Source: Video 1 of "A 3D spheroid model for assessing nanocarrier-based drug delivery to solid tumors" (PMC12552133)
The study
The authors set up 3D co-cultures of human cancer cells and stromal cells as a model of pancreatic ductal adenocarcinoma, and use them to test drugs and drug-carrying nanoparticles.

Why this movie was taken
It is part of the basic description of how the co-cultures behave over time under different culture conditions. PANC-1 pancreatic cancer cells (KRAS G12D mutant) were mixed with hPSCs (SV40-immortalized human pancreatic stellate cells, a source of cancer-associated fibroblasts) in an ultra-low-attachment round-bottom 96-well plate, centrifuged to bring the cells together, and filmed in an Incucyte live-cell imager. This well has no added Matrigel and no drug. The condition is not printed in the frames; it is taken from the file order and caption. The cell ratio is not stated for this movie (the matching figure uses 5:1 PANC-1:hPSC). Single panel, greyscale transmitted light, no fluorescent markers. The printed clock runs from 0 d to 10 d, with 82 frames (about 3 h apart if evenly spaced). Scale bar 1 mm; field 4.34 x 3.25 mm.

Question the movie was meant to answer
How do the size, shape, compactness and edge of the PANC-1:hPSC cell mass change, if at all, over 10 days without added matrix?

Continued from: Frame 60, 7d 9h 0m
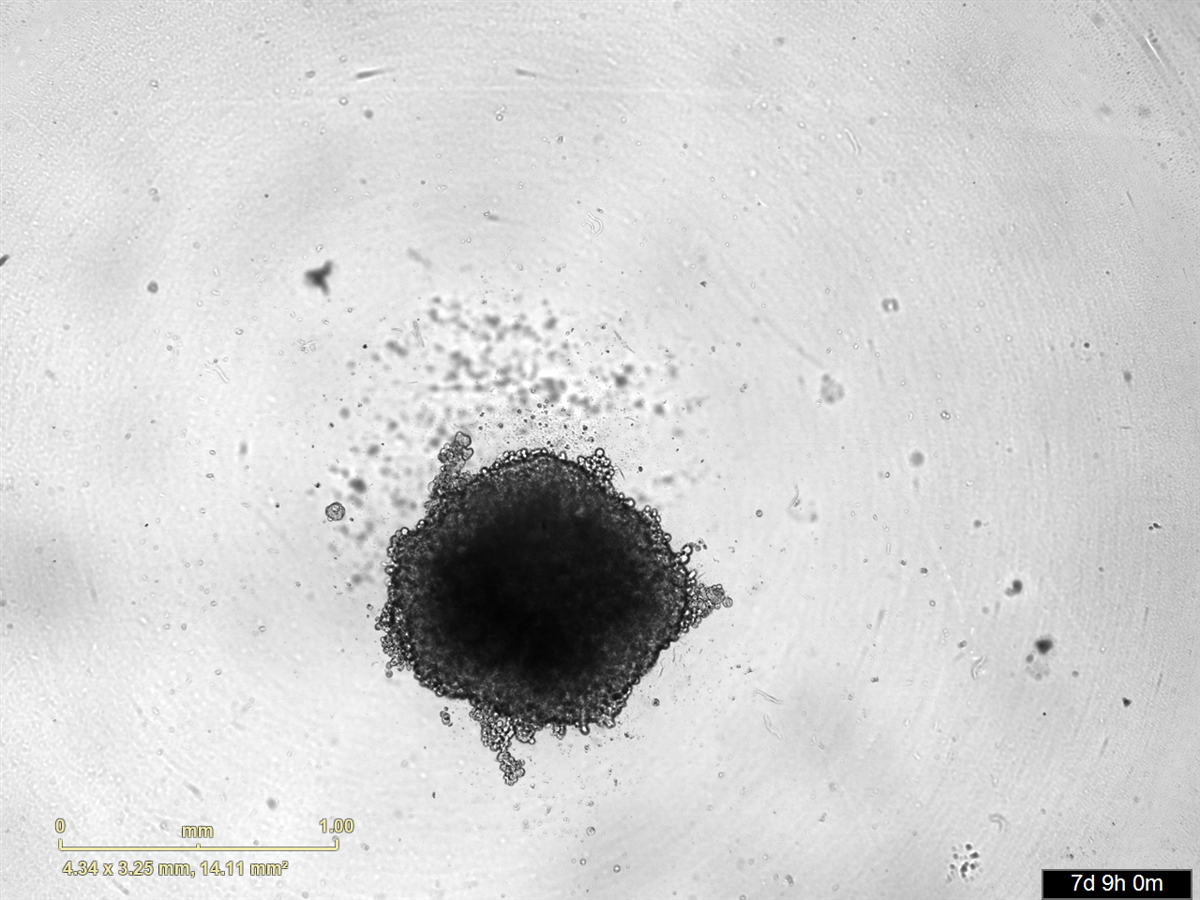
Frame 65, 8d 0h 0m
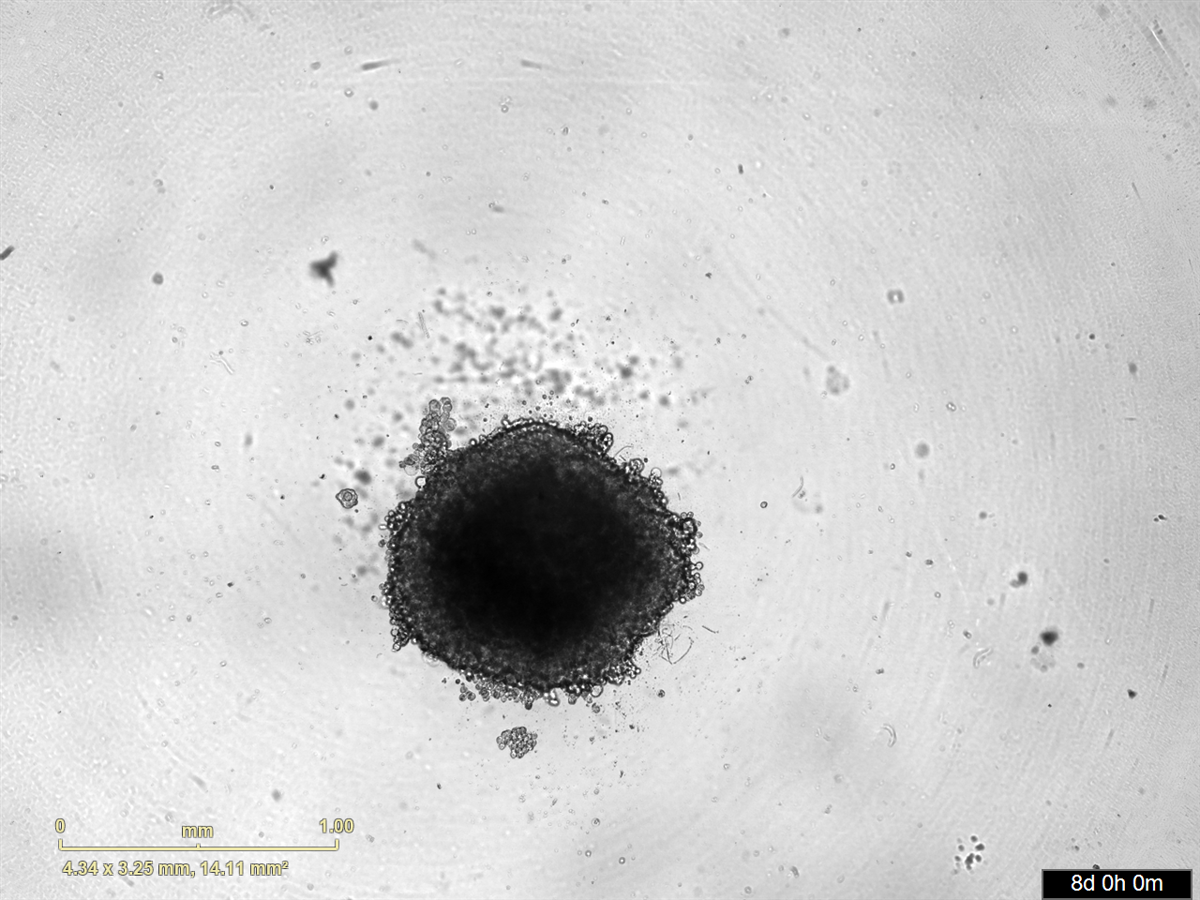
The cell mass is cleaning up its outline by two opposite routes: one loose appendage breaks off while another folds back in. The lower tail still holds at 7d 12h but parts by 7d 15h at the thin bridge, as its drawn-out links suggested, so the reattachment I described was only temporary. The cells on the core side of the break collapse into a low fringe, and the severed tip rounds into a compact cluster, so its cells still adhere to one another even though their bond to the core failed.

The right-hand projection swings along the margin, then flattens into the cell coat by about 7d 21h, which further weakens an invasion reading. Adhesion and cortical tension probably draw it in. The upper-left club persists.

The core keeps creeping back, about 0.1 mm in 15 h, with its size steady near 1.1 × 1.0 mm. The severed cluster follows at a similar pace without visible contact, favouring passive sliding over pulling. Any balance of division and loss remains hidden.

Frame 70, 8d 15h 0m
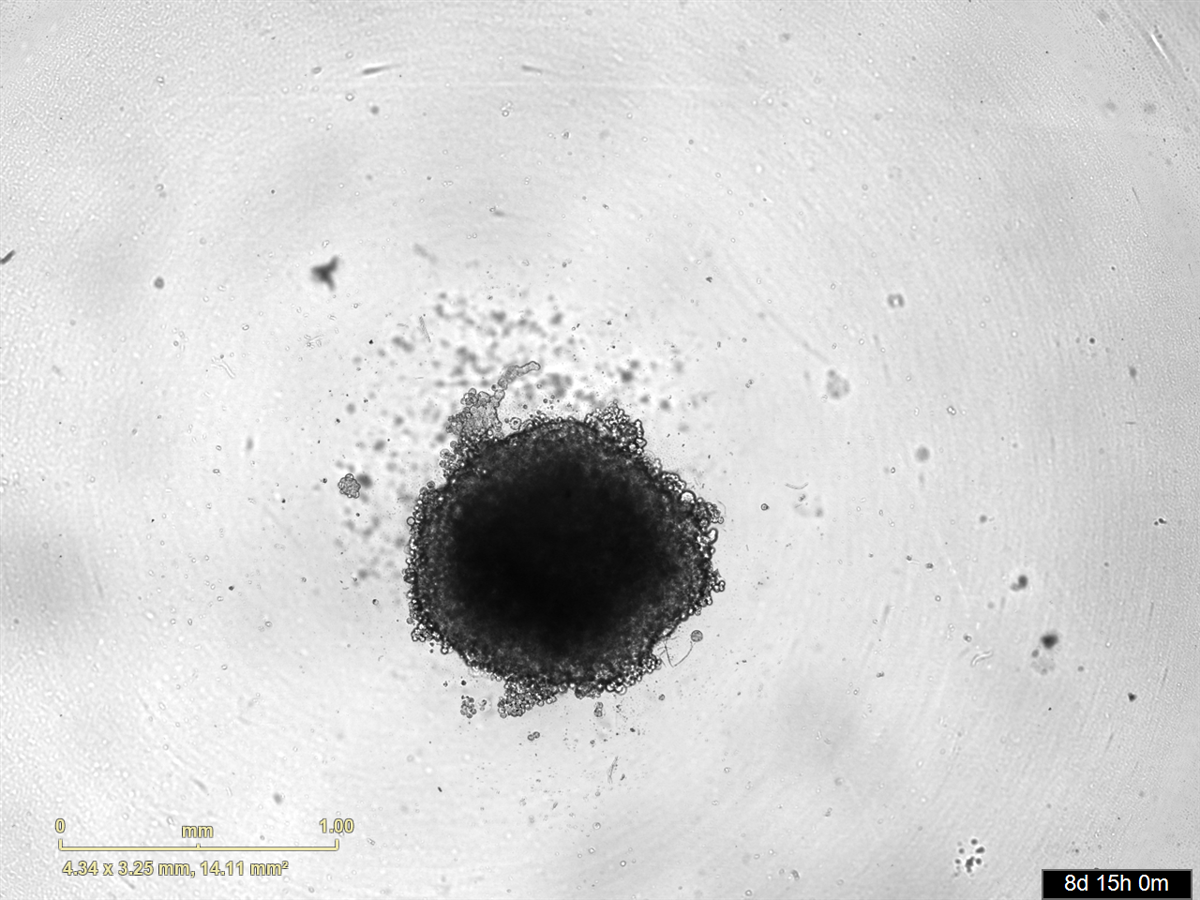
The cell mass takes back the cluster it lost, while its upper appendage extends a thin strand. The severed lower cluster elongates toward the core by 8d 6h, touches the fringe by 8d 9h, then shortens and broadens into it by 8d 15h. Sliding probably brought it close, after which adhesion and cortical tension drew it in. The break I described as an outline clean-up was therefore reversible.

The upper-left club broadens into a paler patch, gathers again, then by 8d 12h sends out a narrow, curved process that reaches roughly 0.2 mm by 8d 15h. It could be a chain of cells or elongated cell protrusions, but loosened cells or matrix drawn out by fluid would look similar. Stellate cells cannot be singled out, so invasion remains unproven.

The core stays near 1.1 × 1.0 mm. By 8d 3h it has settled to within about 0.03 mm of where it sat before the slide, which fits a body returning passively to the low point of the well, and it then shifts about 0.07 mm sideways. A few of the rounded floor particles still show beyond its upper rim.

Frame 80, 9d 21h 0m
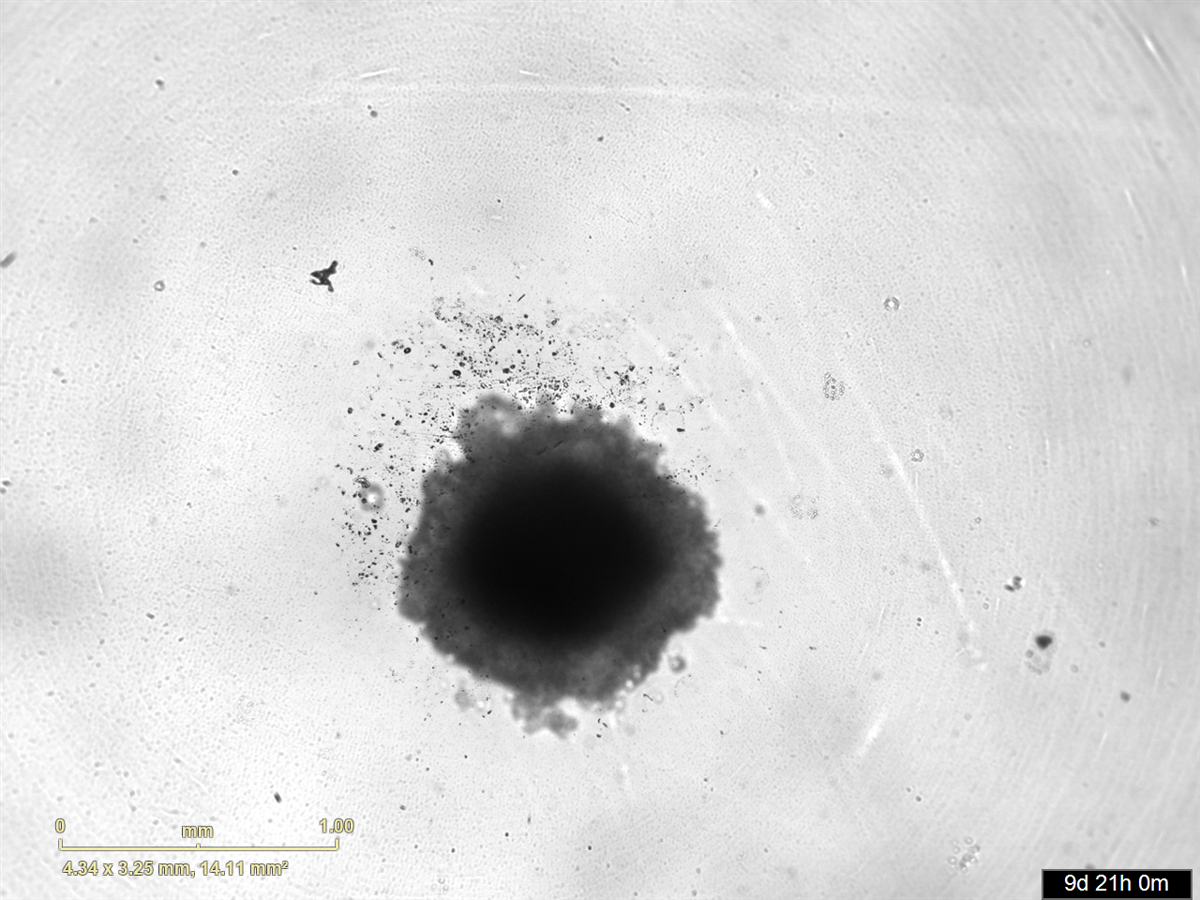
The cell mass folds its long strand back into the loose coat while the core stays near 1.1 × 1.0 mm; by 9d 15h the outline of core plus attached coat is about 4% larger than at 8d 15h. The strand swings to the opposite side by 8d 21h, straightens outward by 9d 0h, then lies folded along the upper margin by 9d 3h and gathers into a thicker patch by 9d 15h. Such flopping suggests a flexible, beaded chain of cells moved by fluid and then held by adhesion, rather than invasion. The lower cluster's retraction was also incomplete: it re-extends as a tail by 8d 21h, then shortens and thickens without disappearing.

By 9d 21h the focus has moved to the plastic, so the blurred, paler rim is not evidence of loosening or death. The specks that have lain blurred beside the mass since the first frame are now sharp. They are small, irregular and mixed with scratches, which marks them as dirt or damage on the plastic rather than cells. The rounded particles exposed by the slide were sharp in the cells' own plane, so they are a separate population, and hidden shedding remains their likeliest source.

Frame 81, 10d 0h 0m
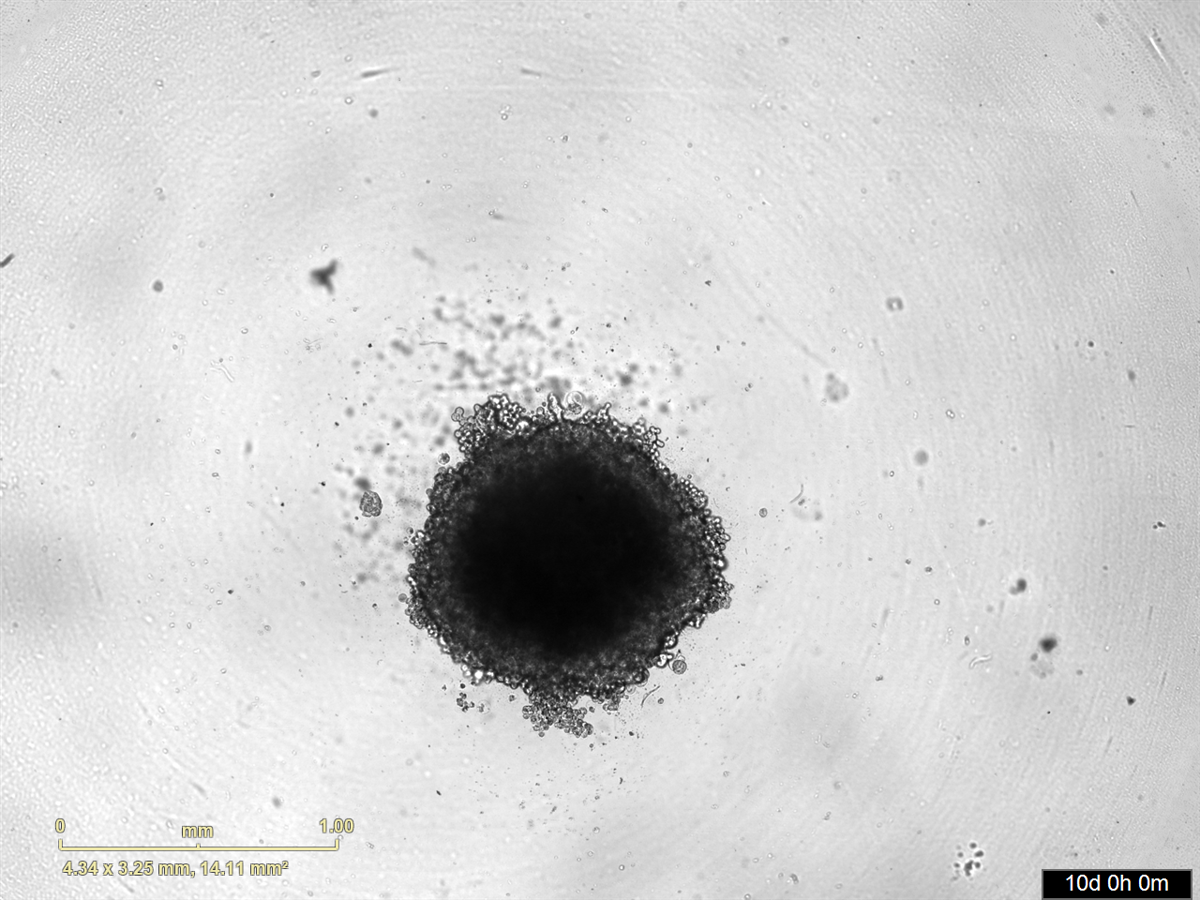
The cell mass holds its form over these last 3 h: the core stays near 1.1 × 1.0 mm and the lower tail remains attached. With focus back on the cells, the rim still carries its coat of distinct, rounded cells, so its paleness at 9d 21h reflected focus rather than dispersal. The specks on the plastic blur again as the rim sharpens, which confirms that they lie at another depth.

Over 10 days without added matrix, the co-culture has contracted from a loose disc about 1.8 mm across to a rounded, optically dense body. Most shrinkage came in the first five days, followed by a plateau from about day 5 to day 8. Since 8d 0h the outline of core plus attached coat has widened by nearly 10%, a slight late expansion that could be division, loosening of the coat or both. Adhesion, cortical tension and perhaps cell-made matrix probably suffice to hold the core together, but not to compact its surface into a smooth spheroid. No clear invasion is visible; division offset by loss, stellate-cell contribution and core viability would need markers.

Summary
Cells denied a surface to grip built a tissue from their own contacts. At 0 h, PANC-1 and stellate cells lay in a loose disc about 1.8 mm across. By 9 h they had gathered into clumps, opening gaps. From 15 h to about 2 d the network drew inward while weak links tore and some re-fused. The last obvious holes closed by 2d 12h. The mass then rounded and darkened, probably by stacking and closer packing, reaching about 1.15 × 1.0 mm at 5d 3h. It held near 1.1 × 1.0 mm until about day 8, beneath a coat of round cells that formed, lost and regained appendages, and widened slightly by day 10. Around 6d 21h the body slid about 0.3 mm intact and drifted back over the next day or so, probably passively, showing strong internal links and little anchorage. The slide exposed rounded particles that are probably shed cells and fragments. Adhesion and actomyosin tension, perhaps with stellate-cell matrix, are the likely drivers, inferred from other spheroid systems rather than shown here.

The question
The movie answers this clearly for outline and partly for compactness. Without added matrix, the mass contracts to roughly 40% of its starting projected area by day 5, plateaus, then re-expands by nearly 10% of its own outline between days 8 and 10; how much of that is coat rather than core is unclear. Its shape goes from ragged disc (0 h) through a lobed, perforated sheet (1d 12h) to a domed body with corners (5d 3h) and a nearly round core (7d 9h, 10 d). The edge never becomes smooth. Darkening suggests thickening, but volume and density cannot be measured from a top view.

The companion wells put this in context. With 2.5% Matrigel, the same co-culture (Supplementary Video 2) was already about 1 mm across at its first frame, tightened to a round body about 0.55 mm across by 18 h, then grew roughly fourfold in area to about 1.05 mm by 10 d, with a defined edge and fine lines radiating from it. So the two conditions end at similar projected sizes by opposite routes: slow compaction without Matrigel, fast compaction and then growth with it. A BxPC-3:hPSC well without Matrigel (Supplementary Video 3) still tightened to about 0.45 mm within a day, so the slowness here probably reflects weak PANC-1 adhesion, which Matrigel can compensate. Each is a single well, and equal seeding is not stated.

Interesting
First, a loose coat persists over a cohesive core, clearest at 7d 9h and 10 d. It could reflect adhesion-based sorting, surface division or dying cells. I am confident of the coat, not its cause. Labelling each cell type, with cadherin, EdU and caspase-3 staining, would separate these.

Second, the core keeps darkening from 5d 3h to 10 d while its footprint changes by less than a tenth. Vertical growth, closer packing, matrix deposition or central death could each do this, and steady growth in the Matrigel well makes division hidden by compaction or shedding worth testing. I am fairly sure of the darkening, though light levels were not calibrated, and unsure of its meaning. Light-sheet volume measurements, with sections stained for Ki-67, collagen, hypoxia and death, would test it.

Third, the early sheet tears and then heals, as around 1d 12h to 2d 3h. Tension may initially outpace adhesion in weak bridges. I am confident of the sequence and moderately confident of the mechanism. Blebbistatin, cadherin or integrin blockade, and varied stellate-cell fractions could test it.

